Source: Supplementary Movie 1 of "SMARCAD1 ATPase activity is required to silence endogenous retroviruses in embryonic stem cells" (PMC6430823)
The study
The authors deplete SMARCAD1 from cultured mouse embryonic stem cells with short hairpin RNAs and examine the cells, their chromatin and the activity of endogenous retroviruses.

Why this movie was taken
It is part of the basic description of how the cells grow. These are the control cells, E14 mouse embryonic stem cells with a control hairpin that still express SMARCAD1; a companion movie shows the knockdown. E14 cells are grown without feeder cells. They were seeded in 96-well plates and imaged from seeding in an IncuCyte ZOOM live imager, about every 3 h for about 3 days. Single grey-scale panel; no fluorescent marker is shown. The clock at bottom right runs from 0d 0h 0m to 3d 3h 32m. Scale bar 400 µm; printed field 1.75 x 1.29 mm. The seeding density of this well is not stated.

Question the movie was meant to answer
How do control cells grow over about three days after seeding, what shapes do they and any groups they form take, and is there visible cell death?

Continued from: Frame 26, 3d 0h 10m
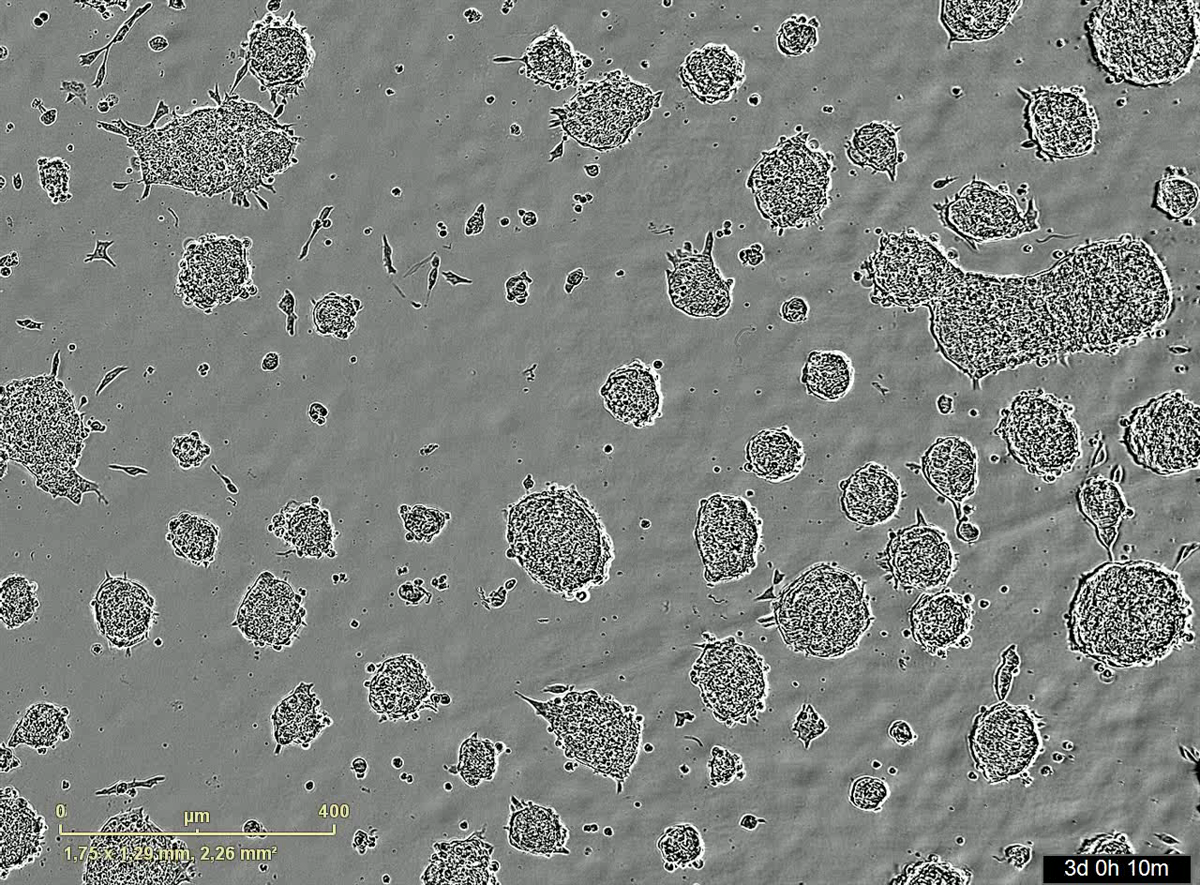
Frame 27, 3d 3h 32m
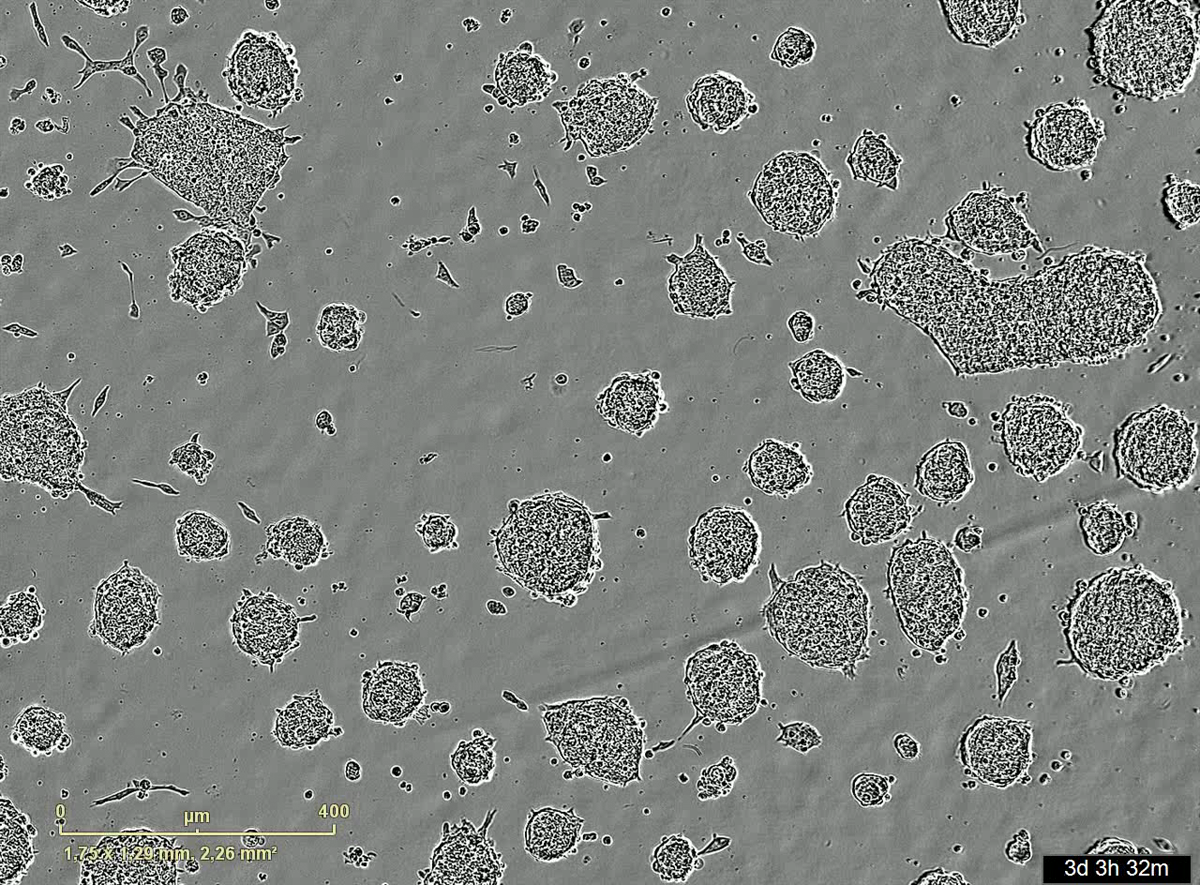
The colonies are still fusing and integrating as the movie ends, while the area they cover hardly changes over these 3 h. On the dense side, two touching colonies became one oval about 175 µm long with no visible boundary, and the 450 µm body lost its remaining internal borders while another colony settled against its concave edge. E-cadherin contacts have probably spread through these junctions, although the pointed lower corner remains anchored.

Weaker links broke: the stalked colony separated from its small cluster, the tapered one retracted from its large neighbour, and both rounded up. Thin contacts therefore do not commit colonies to fusing. On the sparse side, the sheet absorbed its rounded patch and now contacts the colony below, while its links to the one above are gone. Spreading persists: a rounded dense-side colony turned angular.

Over three days, these control cells went from scattered single cells to mostly compact, probably domed colonies, with a flat, spindly minority. The covered area rose about fivefold, so net growth is well supported, although merging hides the division rate. Some small round bodies may be dead; no colony collapsed.

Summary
Dissociated embryonic stem cells rebuilt colonies by adhering, joining, compacting and probably dividing. At 0 h, most were round single cells or small clumps. By about 9.5 h, many had spread, and neighbours were drawing into compact islands. By about 21 h the islands had enlarged on the dense and the sparse side alike. From about 1d 3h, fusion produced the largest jumps in colony size, and junctions often disappeared within 3–6 h. E-cadherin contacts, which hold such cells in tight colonies in other work (PMC1762325), and cortical actomyosin tension probably drove joining and rounding, while integrin-based, actin-driven spreading opposed them; none of these molecules is labelled here.

Compaction was reversible throughout, but groups became rounder on balance: the median eccentricity of those over 40 µm fell from about 0.8 at 21 h to about 0.55 by 2d 15h. By 3d 3h, fusion on the densely seeded side had produced a body about 450 µm long, while a flat sheet with long processes persisted on the sparse side. Merging hides individual colony growth, but the covered area rose about fivefold, from 5% to 27% of the field, mostly after the first spreading at 9.5 h and even as colonies compacted. Spreading alone is unlikely to explain this, so net proliferation is well supported; if colonies are domed, area underestimates it.

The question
The control cells expanded from scattered single cells into mostly smooth, compact, multicellular colonies, with a minority of flat, angular or process-bearing groups and persistent spindle-shaped single cells. Frames at 0 h, 1d 6h, 2d 3h, 2d 15h and 3d 3h show this clearly. The movie answers growth only partly: net expansion is evident, but division rate is not, because fusion is frequent and 3 h sampling misses most mitoses. It also answers death only partly. Small round bodies roughly doubled in number by about 1d 12h and then levelled off while the colonies kept expanding. Some stayed fixed and never spread for most of the movie, which fits dead cells or debris, yet one cluster of round bodies had been spread 3 h before and was adherent again 3 h later. No colony visibly disintegrates. Without a viability marker, low-level death cannot be measured.

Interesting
Colony fusion often resembles coalescing droplets, yet the 450 µm body kept a concave edge and a pointed corner. Tension may be resisted by local adhesions. The shapes are clear, the mechanism is a guess; E-cadherin blockade, mild myosin inhibition and paxillin imaging would test it.

Some thin links broke: at 3d 3h, the stalked and tapered colonies had separated and rounded, whereas broad contacts usually integrated. A minimum contact width may be needed for fusion. The cases are few, and several colonies carry loose fibres that swing between frames and can look like links, so the pattern is only suggestive. Measuring contact width against outcome, with E-cadherin-GFP imaged every few minutes, would test it.

The sparse-side sheet stayed flat for about a day, even after absorbing neighbours, with spindle cells around it, and another large colony at the sparse edge also kept a spiky outline. By eye, flat, process-bearing sheets are far more common in the companion knockdown movie, so this shape occurs in control cells too, as a minority. It could reflect stronger substrate adhesion, early differentiation or exit from naive pluripotency. The persistence is clear, but cell identity and the spindle cells' origin are unknown. A Rex1-GFP reporter, Nanog and lineage-marker staining, and sparse-label tracking would distinguish these.

